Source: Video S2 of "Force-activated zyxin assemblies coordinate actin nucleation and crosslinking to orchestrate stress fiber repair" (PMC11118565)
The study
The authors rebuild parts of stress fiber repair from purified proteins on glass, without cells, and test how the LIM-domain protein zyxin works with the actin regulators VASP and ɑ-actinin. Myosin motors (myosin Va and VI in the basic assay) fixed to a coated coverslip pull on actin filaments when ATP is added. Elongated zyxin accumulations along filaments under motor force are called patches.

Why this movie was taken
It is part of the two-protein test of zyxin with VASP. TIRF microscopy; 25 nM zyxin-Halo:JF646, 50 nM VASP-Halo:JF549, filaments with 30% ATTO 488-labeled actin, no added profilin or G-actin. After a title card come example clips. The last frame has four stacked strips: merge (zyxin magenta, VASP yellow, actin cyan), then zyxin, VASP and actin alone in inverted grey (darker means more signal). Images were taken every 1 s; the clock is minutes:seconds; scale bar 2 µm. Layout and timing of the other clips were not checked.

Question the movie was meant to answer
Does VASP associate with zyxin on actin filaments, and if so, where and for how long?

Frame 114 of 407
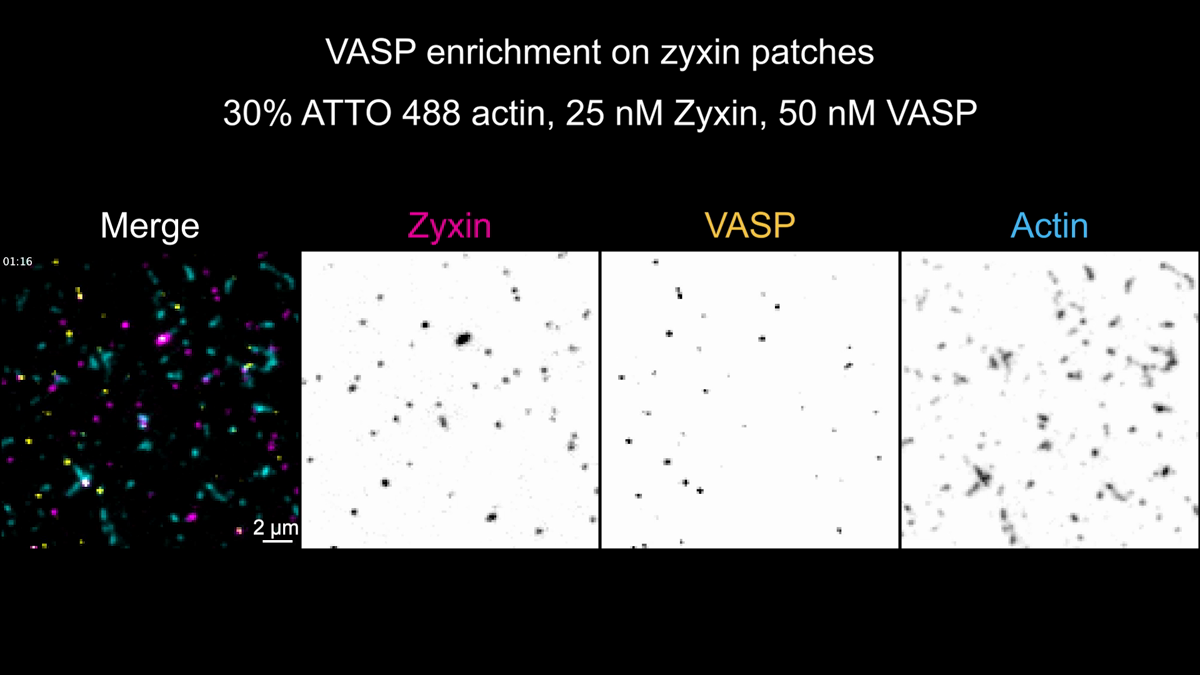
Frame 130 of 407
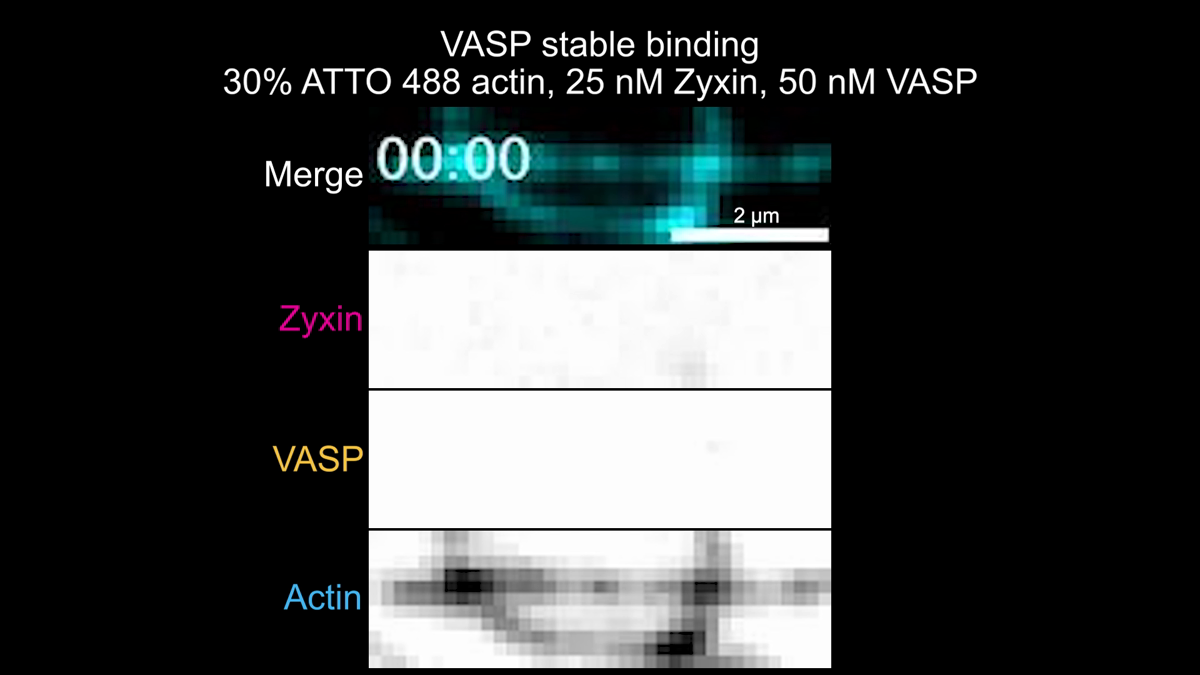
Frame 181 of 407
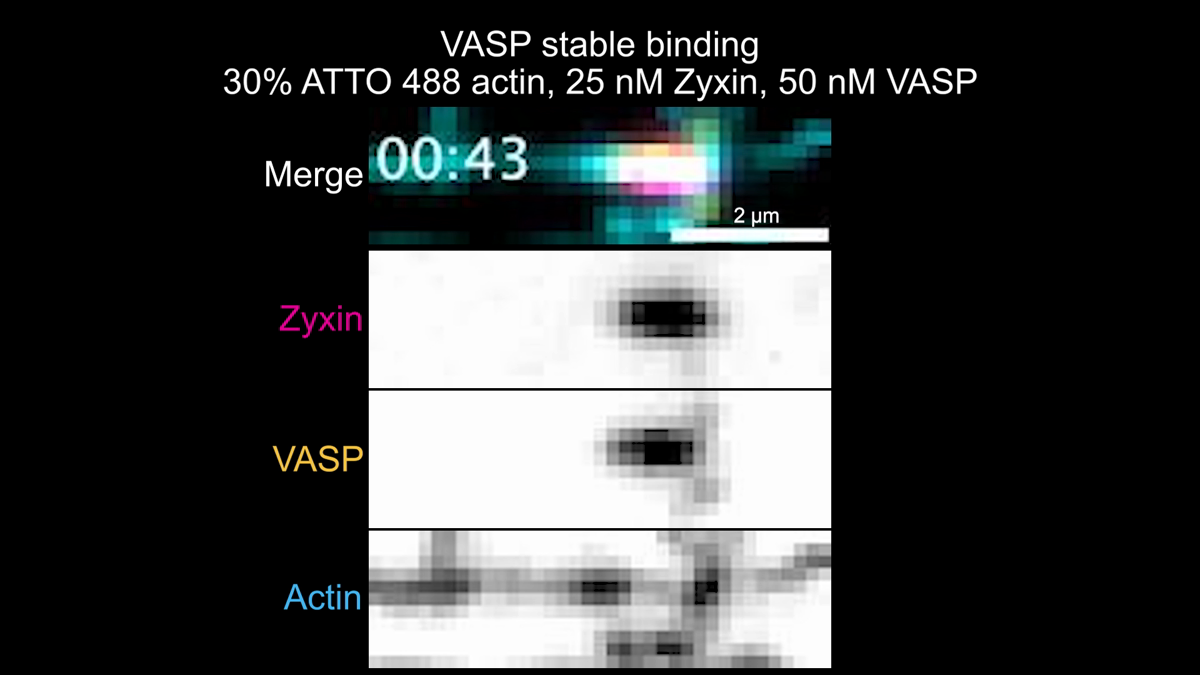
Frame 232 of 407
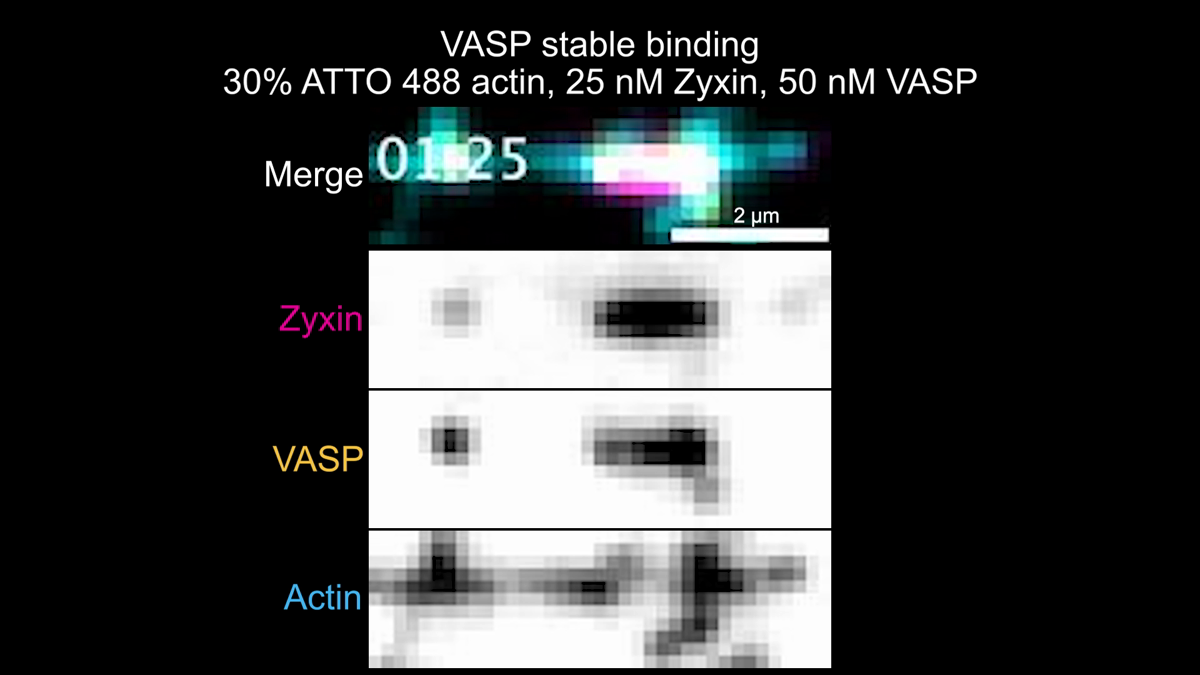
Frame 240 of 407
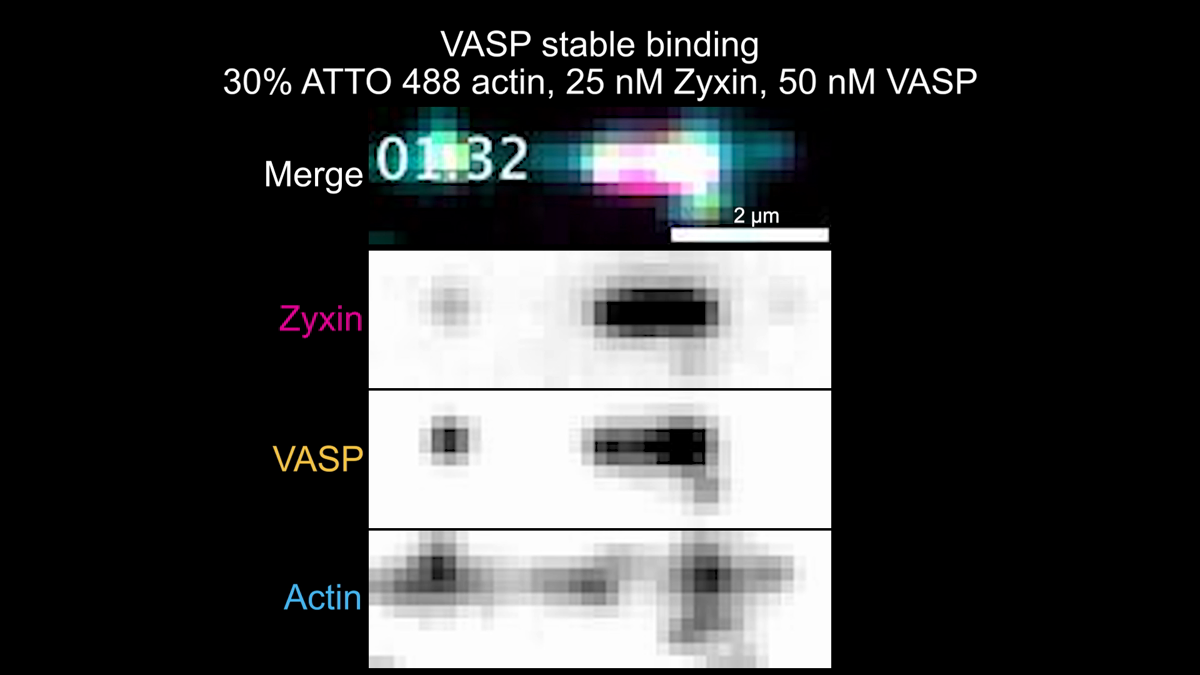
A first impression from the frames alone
Zyxin patches stay nearly free of VASP for seconds to tens of seconds with VASP in solution, then fill abruptly. Seen: zyxin appears by about 00:08, is clear by about 00:15 and grows, but VASP only flickers until it jumps within a second at 00:38. The right-edge patch of the first clip keeps its zyxin after losing most of its VASP at about 00:29, and the third-clip patch is strong and almost VASP-free at 00:10-00:14. Background: VASP is added at twice the zyxin concentration. Established: zyxin's proline-rich repeats bind the VASP EVH1 domain, and a head-tail interaction within zyxin that can limit partner binding has been discussed in other work. Inference: bound zyxin may exist in a state that does not accept VASP and later open, perhaps under load. Alternatively, weak single EVH1 contacts may need a certain zyxin density before a tetramer is held. The first idea predicts switching at constant zyxin; the second predicts a reproducible zyxin threshold. VASP's early arrival on modest zyxin in the third clip (00:07) argues against a simple threshold.

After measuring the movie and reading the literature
VASP often settles on zyxin patches late
On pulled actin filaments the repair protein zyxin gathered before its partner VASP settled in all four patches whose start could be measured, but whether VASP waits for enough zyxin, for a second filament or for a change in zyxin itself cannot be told from these movies.

The tests that would settle the mechanism could not be run: unclipped intensities from many patches, VASP titration, monomeric VASP and zyxin head-tail mutants are not available. What follows is therefore a description of timing with an inferred cause.

In 4 of 4 patches with a visible start, zyxin reached half its plateau before VASP: both single-patch clips here and two clips of Video S6, which contain extra proteins. The S6 bridge clip had to be read by merge colour, because its zyxin and VASP labels appear swapped. The long, nearly VASP-free spell, about 20 s, occurs in only 1 of the 4. In the 'transient' clip VASP touches the patch within seconds, leaves it almost empty at 10-15 s, and stays only from about 49 s. The one-second fill is not confirmed: in the 'stable' clip VASP climbs with strong flicker over about six seconds while zyxin grows. Contrast clipping exaggerates the gap but does not create it all.

The obvious explanation is multivalent capture. VASP has four arms, and more zyxin would give more contacts and longer stays. The paper's mutants support it: long stays need zyxin's repeats, and VASP's own actin binding strengthens them. VASP follows zyxin in 3 of 5 patches of this movie.

Several measurements do not fit zyxin density alone. In 2 of 3 clip-1 patches VASP does not follow zyxin, and in one it falls while zyxin rises. In one half of the clip-2 patch VASP gains about 2.5-fold at matched zyxin, and matched pixels gain later in both clips. In clip 3 a change in ratio fits better than any zyxin power or threshold. Early VASP peaks are at the top of the off-patch range, so they need not be single molecules.

A second filament may help: an actin junction reaches the clip-2 patch as VASP fills. This is 1 of 5 patches. A closed zyxin state is also possible; brief VASP landings on a young patch count against a strict version.

The source plots apparently the same two patches in Fig. 2G and names stable and transient modes. In the passages read it does not measure the delay. Figs. 4-6, which use VASP in other mixtures, were not opened. The nearest outside result is lamellipodin, whose clusters lengthen VASP's stay from 0.49 to 33 s. What remains new is small: a measured lag in four patches and an imperfect link to zyxin amount. I rate it a new case of a known kind, with mechanism undecided.

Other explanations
1. A second actin filament supplies more VASP sites (about 17%). For: in clip 2 an actin junction moves from x=94 (0 s) to about 206-217 (34-38 s) and 243 (44 s); actin at the patch's left edge goes from 55 (20 s) to 132 (44 s). Against: seen in 1 of 5 patches; not scored in clip 1; not obvious in clip 3; the right half fills too. Cause untested.

2. Zyxin closed-to-open state, perhaps with load (about 15%). For: VASP changes at matched zyxin in clip 2, a ratio switch fits clip 3 best, and 2 of 3 clip-1 patches change VASP without following zyxin. Against: VASP lands on the young clip-3 patch at 7 and 9 s, and its gains reverse within seconds. No head-tail mutant or load readout exists here.

3. Other local or reversible causes, such as lost actin contact, focus or height (about 13%). Not measured.

4. Display clipping alone (about 5%). Exaggerates the gap; does not explain the clip-3 reversal of order. Fig. 2G also shows sparse early VASP.

5. Mixing or bleaching (about 5%). Proteins are added in one mix during imaging. Field VASP fell from about 4.6 to 3.2 over clip 1, much less than the right patch's loss; bleaching of bound VASP was not tested separately.

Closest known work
Nearest: PMC11118565 (source, opened): same patches in Fig. 2G, transient and stable modes, mutants. Left as new: only the measured lag in four patches and the imperfect VASP-zyxin relation.

PMC4543927 (opened at passages): clustered lamellipodin, another EVH1 ligand on actin, lengthens VASP barbed-end dwell from 0.49 s to 33 s. Same: clustering turns brief visits into long ones. Differs: ligand, growing barbed ends, no force-made patch.

PMC3711034 (opened at passages): zyxin accumulates at damaged stress fibers and recruits VASP (citing Smith et al. 2010); no single-patch relation in the passages. Smith et al. 2010 was not found by search.

PMC12757075 (opened at passages): actomyosin drives VASP recruitment to alpha-catenin-vinculin; different adaptor.

PMC8789275 (opening only, not opened): EVH1 motif context. Searches on zyxin head-tail control showed no paper testing VASP exclusion by it.

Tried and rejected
Constant VASP:zyxin proportion: worst of seven fits in clip 2 (560, against 498 threshold, 503 switch, 507 square or cube) but only third worst in clip 3 (639; cube 641, fourth power 658), where the ratio switch is best (618). My first version said 'next to worst'; that was wrong. These scores carry no penalty for extra parameters and ignore autocorrelation, so differences of a few units mean nothing.

Common sharp zyxin threshold: best fit 68 in clip 2 and 28 in clip 3, on scales not known to match; not supported.

Bulk bleaching and channel offset: field loss is modest and offset is about 1 video pixel.

Not used: clip-2 spot totals in a check (edge exclusion gave false zeros); blob list in a check (contains title lettering). The largest size class in a check includes one separator-frame artefact. Media-6 bridge values were first read with swapped labels and corrected by the colour test. The ablation VASP box includes bundle signal and its clock was not read.

